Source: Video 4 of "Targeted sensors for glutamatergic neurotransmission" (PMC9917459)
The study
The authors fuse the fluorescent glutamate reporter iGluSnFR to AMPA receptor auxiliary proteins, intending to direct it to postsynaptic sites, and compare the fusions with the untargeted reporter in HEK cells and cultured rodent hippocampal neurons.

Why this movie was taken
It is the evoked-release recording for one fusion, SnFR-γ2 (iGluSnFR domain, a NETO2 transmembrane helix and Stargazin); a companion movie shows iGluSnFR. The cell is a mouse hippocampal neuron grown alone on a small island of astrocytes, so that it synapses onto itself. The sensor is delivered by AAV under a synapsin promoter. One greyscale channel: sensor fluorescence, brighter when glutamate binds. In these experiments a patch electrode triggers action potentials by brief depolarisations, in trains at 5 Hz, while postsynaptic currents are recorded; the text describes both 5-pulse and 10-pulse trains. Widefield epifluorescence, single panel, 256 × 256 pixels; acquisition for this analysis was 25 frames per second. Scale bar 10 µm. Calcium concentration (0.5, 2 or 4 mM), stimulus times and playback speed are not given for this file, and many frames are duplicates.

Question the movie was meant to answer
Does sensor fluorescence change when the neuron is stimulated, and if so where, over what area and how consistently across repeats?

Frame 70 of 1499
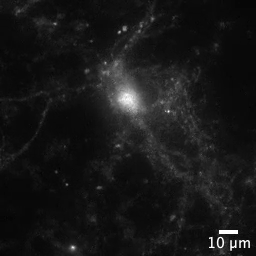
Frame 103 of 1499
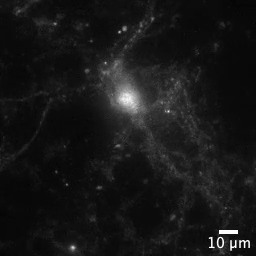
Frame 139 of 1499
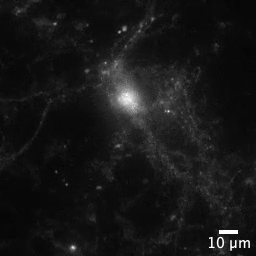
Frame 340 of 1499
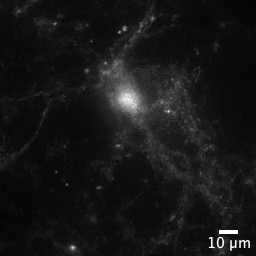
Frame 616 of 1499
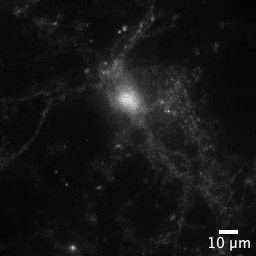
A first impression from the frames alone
SnFR-γ2 responses are smaller on average but about twice as patchy as untargeted iGluSnFR. The train-averaged neurite response is about 2.7% against about 6% for iGluSnFR under the same ten-by-five schedule, yet it is concentrated in spots about 2 µm across. That is what would be expected if Stargazin enriches responsive sensor at synapses while surplus, non-responding sensor raises resting fluorescence. The comparison comes from my earlier analysis of one cell per sensor, so the targeting explanation is inference.

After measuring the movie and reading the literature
Synapse-targeted glutamate sensor: smaller, more spot-like responses
In one neuron carrying the synapse-targeted glutamate sensor, stimulation brightened the cell about a third as much, and in a more spot-like pattern, than in one neuron carrying the ordinary sensor; the paper already reports the spot-like pattern, and the movies cannot say why the response is smaller.

SnFR-γ2 carries a Stargazin anchor meant to hold a glutamate sensor near postsynaptic receptors. If it works, evoked fluorescence should be confined; an unanchored sensor should also report glutamate reaching nearby membrane. The first reader saw smaller, about twice as patchy responses in Video 4 than in the iGluSnFR companion.

The tests that would show the cause (several cells per sensor, matched calcium, a tail mutant) cannot be run on these files. What can be seen is a difference between one cell and one cell.

That difference is real. Over ten trains each, at matched brightness, the train-averaged rise is 2.4% for SnFR-γ2 and 7.4% for iGluSnFR, lower in ten of ten trains. Noise-corrected spatial CV is 0.86 against 0.54, falling to 0.64 against 0.50 with coarser smoothing, so "twice" is the upper end of 1.3 to 1.9. Structure finer than 2.5 µm differs most, 0.49 against 0.16, and in 15 of 15 tiles exceeds every iGluSnFR tile; total CV does so in only 3 of 15. The hottest tenth of pixels carries equal shares in both.

One control went partly against the claim. The iGluSnFR neuron is a thicker meshwork with a smoother resting image. Blurring Video 4 to match removes the spot-width difference (1.6 becomes 3.8 µm, against 2.6) and cuts the fine-scale fold to 1.6; total CV stays higher, 0.72 against 0.54. Blur-matching may overcorrect, since an untargeted sensor is itself smoother at rest. Compression at comparable noise does not reproduce the result. Bulk movies agree on width (11 against 4 events) but not on amplitude.

Confinement is supported mainly by the paper: regions of 2.5 against 9.6 µm² over six cells each, silent neighbours, narrower spontaneous spots and punctate surface label. SnFR-γ8 does not show smaller regions than iGluSnFR, and Video 4 does not show responsive spots to be specially rich in sensor.

The smaller mean has no settled cause. Surplus idle sensor is possible: the paper notes intracellular sensor. So is weaker gain: HEK responses are about 1.1 against 2.5, P = 0.07. But spontaneous responses are larger for SnFR-γ2, and selected regions overlap in amplitude. Calcium is unstated.

The finding is the paper's own: Figure 7 appears to show this neuron, and its regions fall on my hot spots. iGluSnFR3 with a Stargazin tail also gave narrower events. Only the whole-field numbers for this pair are new.

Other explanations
1. Weaker intrinsic sensor response. For: in HEK cells saturating ΔF/F is about 1.1 (n = 8) vs 2.5 (n = 15), EC50 64 vs 24 µM (Fig 1). Against: P = 0.07; the text calls performance similar; spontaneous ΔF/F is larger for SnFR-γ2 (Fig 4F; my 11 vs 4 events); selected-ROI evoked ΔF/F is about 0.2 for SnFR-γ2 and within the iGluSnFR range after its early rundown (Fig 7-S1A, by eye; also Fig 8D). Major part of the smaller mean: 0.5, lowered from 0.7.
2. Cell geometry or focus. For: the iGluSnFR field is a thick meshwork with smoother resting fluorescence (0.158 vs 0.291), and blur-matching removes the spot-width difference. Against: residual CV excess after matching, contrast-matched tiles, six-cell ROI data. Resting smoothness can itself come from an untargeted sensor, so blur-matching may overcorrect. Contributes: 0.7; sole cause: 0.2.
3. Different calcium or release probability. For: calcium is unstated for both files; Video 3's first response is the largest of its trace, as the paper describes for 4 mM, though the same initial peak appears in the rundown example of Fig 7-S1A, whose calcium is not stated in the legend. Against: none available. Contributes to the mean: 0.4.
4. Dimness and video coding. For: harsh re-encoding mimics it. Against: noise-comparable encoding does not. Sole cause: 0.05.
5. Fewer synapses or damaged cell. For: EPSCs are smaller with SnFR-γ2 (Fig 5C). Against: synapse density was similar across sensors (Fig 5-S1), and the abstract states normal release. 0.15.

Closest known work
PMC9917459 (source; opened by passages and figures): same sensors and apparently the same cell. Reports smaller ROIs, silent neighbours, smaller signals and the confinement explanation. Differs: uses ROI size and neighbour correlation, not whole-field mean and CV.
PMC10250197 (iGluSnFR3; opened by passages): a modified Stargazin cytosolic tail gives narrower optical minis, higher SNR and less postsynaptic exclusion than PDGFR display. Same idea of a Stargazin-derived anchor sharpening responses; differs in sensor variant, tail only, and higher rather than lower SNR.
What is left as new: only the whole-field numbers for one cell per sensor.

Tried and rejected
Drift: at most 0.1 px. Repeated frames: no identical kept frames in Video 4. Pedestal error: ±3 levels leaves about a three-fold mean difference. Noise inflating CV: removed by split halves. Compression: 24 settings, not a match at comparable noise. Dropped: spot width as sensor-specific evidence, because it reverses after blur-matching; "SnFR-γ2 signal is more concentrated in its top pixels" (shares equal); resting puncta as evidence of targeting. Limits: Video 4 was decoded every third and Video 3 every second file frame, so only train averages were compared; the bulk-event sample is 11 and 4.

